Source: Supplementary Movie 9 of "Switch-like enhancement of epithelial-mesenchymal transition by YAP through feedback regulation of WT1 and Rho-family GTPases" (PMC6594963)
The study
The authors grow sheets of MDCK (dog kidney epithelial) cells on nanostructured ridge arrays (NRA; ridges 800 nm wide, 800 nm apart and 800 nm high, coated with matrix protein) that imitate aligned extracellular matrix fibres. A stencil confining the sheet is lifted and the sheet is free to expand. They test the part played by the transcriptional co-regulator YAP and by Rho-family GTPases.

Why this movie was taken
To combine YAP overexpression with drugs. Transmitted-light time-lapse (phase contrast according to the methods), no fluorescent marker. Six panels: top row control cells, bottom row YAP-overexpressing cells (YAPOE); columns, left to right, no inhibitor (Control), NSC23766 (Rac1 inhibitor) and ITX3 (inhibitor of TRIO, a Rac1-activating exchange factor). In each panel the sheet is at the bottom and cell-free substrate at the top at the start. A horizontal dashed line crosses each row; its meaning is not stated. The printed clock runs from 20 to 360 min over 18 frames, about 20 min apart. Scale bar 100 µm.

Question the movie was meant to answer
How do the edge of the sheet and the cells in it behave over time in each of the six conditions, and do the conditions differ?

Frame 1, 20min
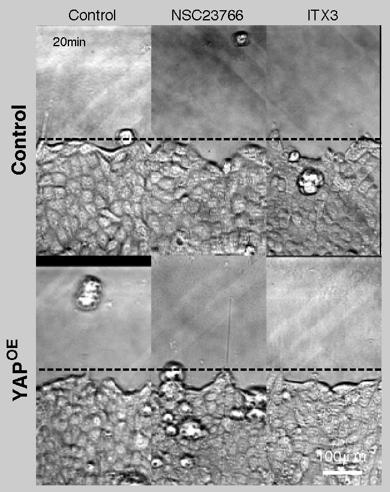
MDCK cells form an epithelial sheet in which cadherin junctions couple neighbours mechanically, while integrins grip the matrix-coated ridges. When the stencil is lifted, edge cells lose contact on one side. In such sheets, Rac1 then typically drives branched actin assembly and lamellipodia at the free margin, and junctions pass the pull to followers. Ridges can bias adhesions and protrusions along their axis, though individual ridges are not resolved here.

YAP enters the nucleus and works with TEAD factors to change transcription when crowding eases or tension rises. TRIO loads Rac1 with GTP; ITX3 blocks that exchange activity, whereas NSC23766 blocks Rac1's interaction with TRIO and Tiam1. The experiment therefore asks whether any behaviour produced by extra YAP requires TRIO–Rac1 signalling.

At 20 min all six sheets are still cohesive, with mostly compact, cobblestone cells behind a shallowly scalloped margin near or just behind the dashed line, probably a starting reference. A few edge cells already project, notably in control + ITX3, but no drug or YAP effect on advance can be judged yet. Rounded, refractile cells, most numerous in YAPOE + NSC23766, are probably dying or poorly attached; some could be mitotic, and one frame cannot assign them to treatment.

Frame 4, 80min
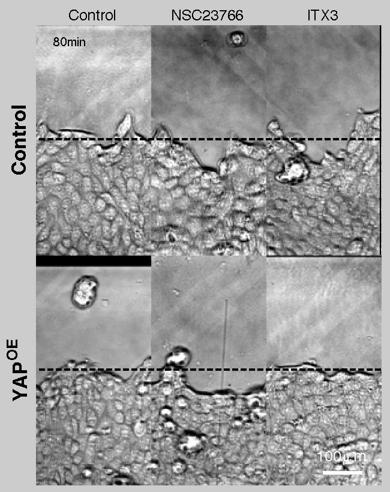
Five of the six sheets are now expanding, as edge cells turn adhesion and protrusion into forward movement. YAPOE without inhibitor and YAPOE + ITX3 each gain roughly 30 µm, the latter with a smooth, coherent front, so ITX3 has not blocked early advance. Both untreated control and control + NSC23766 also move forward, but unevenly: in the latter one flank gains about 40 µm while the notch slips back. Control + ITX3 advances fastest at one flank, by about 60 µm, while its central notch lags.

YAPOE + NSC23766 is the exception: its pointed protrusion collapses by 40 min and most of the margin stays behind the line as a smooth, dark-edged arc. Lost Rac1-driven protrusion probably lets contractile tension along the edge dominate, although poor health could do the same. Beside the arc, though, a column capped by rounded cells pushes about 35 µm outward after 40 min, so movement is not abolished everywhere. The sheet's refractile cells mostly persist for an hour, which argues against mitosis.

In untreated control, the rounded cell at the margin spreads into a spindle pointing outward, so the earlier suspicion of death was wrong for that cell; it was viable and re-attaching, perhaps after division.

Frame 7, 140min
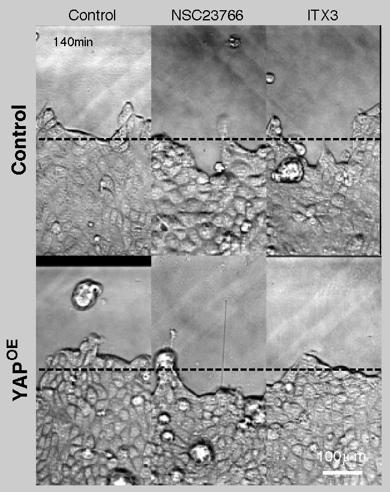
The untreated YAP-overexpressing sheet now pulls ahead: most of its margin moves 40–45 µm in an hour behind a small leader group, with neighbours keeping pace. Extra YAP probably supports adhesion and traction across many edge cells.

Under ITX3 that gain is not shared. In YAPOE + ITX3 one peak advances about 25 µm, while one flank slips back about 50 µm and the other stalls; the earlier coherent advance was therefore not sustained, as expected if TRIO–Rac1 activity is needed.

Under NSC23766 both sheets lose ground in places. Control + NSC23766 cells stay domed, and the flank that had led recedes about 25 µm, yet from about 100 min a single cell beyond the notch sends out a faint, thin lamella that already reaches some 65 µm ahead of its neighbours. Protrusion thus starts in one place without the margin following. In YAPOE + NSC23766 the arc gains nothing, refractile cells drift about 15–25 µm rearward, and the projecting column narrows, which fits contraction exceeding protrusion. The fine strand at its tip could be a weak protrusion or a retraction fibre.

Untreated control extends two fingers while the margin between them lags. Its interior and its edge lose contrast together in one 20-min step, so a focus change is likelier than flattening cells. Control + ITX3 sprouts a pointed protrusion from its notch.

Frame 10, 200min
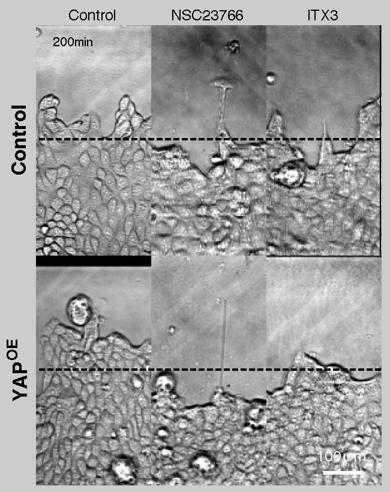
The untreated YAP-overexpressing sheet sustains collective migration: its margin advances another 40–65 µm, and many followers lengthen toward the free space. Neighbours are probably pulling in the same direction through intact junctions. Untreated control cells lengthen their two fingers, and a third, thin-edged finger grows from the margin between them, so the gap is being invaded by a new leader.

ITX3 leaves YAPOE nearly stalled: the peak holds its place to 200 min while both flanks slip back 10–20 µm, strengthening the case that TRIO activity supports the gain. Control + ITX3 extends its needle-like protrusion roughly 65 µm, but few cells follow; the leading flank adds about 20 µm.

Under NSC23766, the YAPOE column collapses rearward by about 60 µm, fastest after 160 min. It leaves a small fragment ahead, so its tip strand was probably a retraction fibre. In control + NSC23766, the faint protrusion becomes a fan-shaped lamella on a stalk, reaching about 95 µm farther while the neighbouring margin recedes. Local protrusion therefore survives, perhaps through residual Rac1 activity or other regulators, without moving the sheet.

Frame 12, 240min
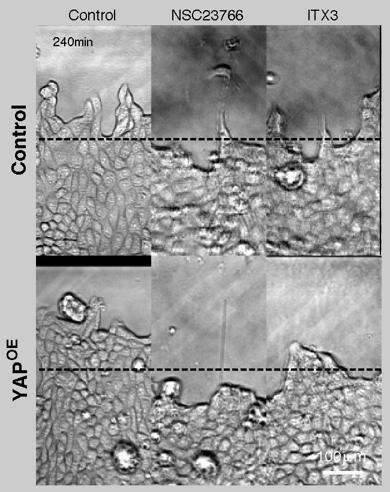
The untreated YAP-overexpressing sheet keeps advancing as a unit: most of its margin gains another 25–35 µm, with columns of elongated followers behind it. Untreated control cells instead invest in fingers. All three lengthen by 30–50 µm, the middle one fastest, but a deep cleft persists, so the gap is being split rather than filled.

In control + NSC23766, the fan-shaped lamella outruns its cell. Its stalk thins to beads by 220 min, and by 240 min only a faint, broken trail runs from the spike-like stump to a crescent about 35 µm farther on. The trail could be a stretched tether or residue left on the matrix, so it is open whether the crescent is still attached; either way, little of its pull seems to reach the sheet.

Both drug-treated YAPOE sheets regain some ground. Under NSC23766 the old column of rounded cells keeps sinking, while well to one side of it a separate, broad bulge swells from the margin after 220 min. With ITX3 the peak leaves its stall after 200 min and advances about 25 µm while its flanks lag, so inhibition appears partial or local. In control + ITX3 the leading flank gains about 25 µm and the notch fills by about 15 µm; its needle hardly lengthens.

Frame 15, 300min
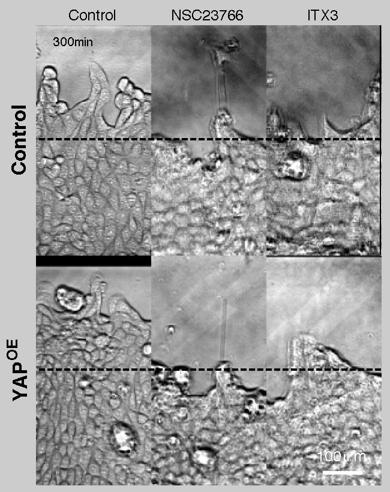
The untreated YAP-overexpressing sheet still migrates collectively: its peaks gain roughly 65 µm and the margin between them about 40 µm, while a refractile clump well inside also shifts forward about 50 µm, consistent with followers travelling too. Untreated control keeps relying on fingers. Its middle one lengthens about 80 µm into a thin-edged tip, whereas the right one rounds into bead-like cells, perhaps dividing or losing adhesion.

In control + NSC23766, paired faint strands from 260 min run between the distant lamella and a rounded body that advances along them; they could be tethers, the two edges of one stretched process, or membrane tracks. One flank of that sheet also regains about 35 µm. In YAPOE + NSC23766 the bulge narrows into a column that advances about 60 µm along a fine straight line seen on the substrate since the start, stalling after 280 min, and the rounded cells to its side recover about 30 µm. Both suggest guidance by ridges or residual membrane, with Rac1 inhibition incomplete or weakening.

Control + ITX3 largely fills its notch, and a smooth concave edge, possibly under tension, forms beside the needle. YAPOE + ITX3 flattens its peak into a striped lamella, gaining only about 20 µm. One flank advances but the other slips back slightly, so coordination remains poor.

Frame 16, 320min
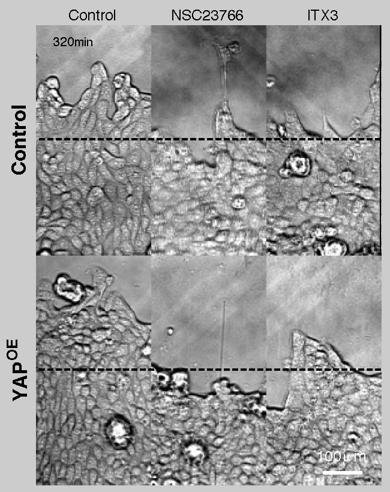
Without drug, YAP-overexpressing cells keep migrating at an undiminished pace. Judged against a fixed substrate speck, because the fields were reframed here, cells deep inside move forward about 29 µm in 20 min and a leader's tip, spreading into a branched fan, about 35 µm, while the margin beside it gains 8–20 µm. Followers are therefore still feeding the front. Untreated control cells reorganise their fingers: the left one shortens by about 15 µm, the middle one gains a similar amount as thicker cell bodies occupy its thin tip, and the cleft to its right fills by about 35 µm.

Under NSC23766, the YAPOE column that grew along the straight line collapses by about 40 µm. The line itself keeps its place relative to substrate specks, so it is probably anchored residue or a ridge-aligned feature, not a protrusion. In control + NSC23766, the rounded body flattens and tapers into the converging strands, which favours a lamella still tethered to its cell.

ITX3 leaves force poorly shared: YAPOE's striped lamella narrows to a point about 15 µm farther on while the lagging flank slips back about 10 µm. In control + ITX3 a wedge grows next to the border finger, which has shrunk to a refractile body, and the notch keeps filling on that side; the concave edge beyond the needle drops back by less than 10 µm.

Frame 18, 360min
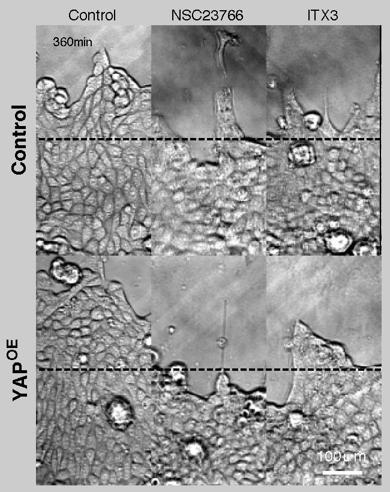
The untreated YAP-overexpressing sheet continues to move as a unit: a refractile clump deep inside shifts forward about 50 µm in 40 min, the same pace as before, and the visible margin 15–30 µm. Its leader tip reaches the field boundary, so its advance can no longer be measured fully. Untreated control cells close the cleft between the middle and right fingers, and the middle tip gains about 35 µm; the bead-like cells now sit behind a smooth shared edge, so wholesale detachment looks unlikely.

In control + NSC23766, the strands part after 340 min, leaving the distal lamella with a free tail about 25 µm beyond the nearest cell, so a lamella that was tethered and has now probably detached fits best. A blunt column advances about 40 µm and one flank spreads a lamella about as far, while the notch between them stays back. YAPOE + NSC23766 remains largely behind the line, its column regrowing only 15–20 µm.

With ITX3, control cells extend the wedge about 60 µm and the needle about 45 µm, and YAPOE gains only about 25 µm at its peak. Overall, extra YAP favours coordinated advance, and both drugs blunt it, consistent with TRIO–Rac1 dependence; one field per condition and possible toxicity limit that conclusion.

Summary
MDCK cells advance collectively when edge cells protrude and grip the matrix while junctions pass the pull to followers; in other sheets, Rac1 typically drives that protrusion. All six sheets began cohesive and scalloped at 20 min. Untreated YAP-overexpressing cells pulled ahead by 140 min, moved most of their margin about 150 µm by 240 min with elongated followers behind, and kept that pace to the end. Untreated control cells grew fingers separated by clefts (140–300 min), then closed one cleft by 360 min; their longest finger reached about 270 µm, but the margin beside it only about 110 µm. NSC23766 left most of both sheets near or behind their starting margins; in control a narrow column, a far-running lamella and, late, one flank advanced. With ITX3, control cells still advanced, unevenly, while YAPOE cells gained about 155 µm at one peak as one flank fell about 65 µm behind its start.

The fields were reframed between 300 and 320 min: substrate specks jump backward by about 13 µm in untreated YAPOE and by up to 15 µm elsewhere, so printed positions understate advance in that step.

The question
The movie answers partly. The conditions do differ: untreated YAPOE advances as a broad sheet, control by fingers (140, 240 and 300 min). The difference lies more in how evenly the margin moves than in how far its tips get. NSC23766 blocks most net advance in both cell types (240–360 min). ITX3 removes YAPOE's coordination more than all its movement (240–360 min); its effect on control cells here is modest, since their notch and flank still gain ground. This fits extra YAP acting through TRIO–Rac1, but does not prove it; TRIO's Rac1-activating domain also activates RhoG (PMC3253119). There is one field per condition, starting edges differ, drug activity is not measured, and YAPOE + NSC23766 already holds many refractile cells at 20 min, so poor health remains an alternative.

The study's other movies show how much controls vary. Untreated control cells advance as a broad sheet in Supplementary Movie 8 but unevenly in Movie 10, and in Movie 8 ITX3 holds almost the whole control margin at its start. NSC23766 restrains most of the control margin in all three. The NSC23766 result is therefore the firmest; finger-like control migration and ITX3's mild effect on controls are not.

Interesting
In control + NSC23766, a lamella runs far ahead on thin strands (240–300 min) and has a free tail by 360 min. Protrusion may continue while rear retraction or force transmission fails. The separation is moderately certain; a thin tether could be missed. Membrane and nuclear labels with a Rac1 biosensor would show whether it is an enucleate fragment with residual activity.

Drug-treated cells form narrow, straight-sided columns (control + NSC23766 and YAPOE + ITX3, 300–360 min). Ridges may still guide cells when Rac1 signalling is reduced. Confidence is low because ridges are unresolved; flat or rotated ridges would test it. The straight line in YAPOE + NSC23766, present from 20 min and fixed relative to substrate specks, could even be a substrate defect.

In untreated control, elongated finger cells become bead-like by 300 min and lie behind a smooth shared edge by 360 min. Followers may replace leaders that divide or lose adhesion. The change is clear, its cause uncertain; histone, E-cadherin and caspase reporters would separate these.

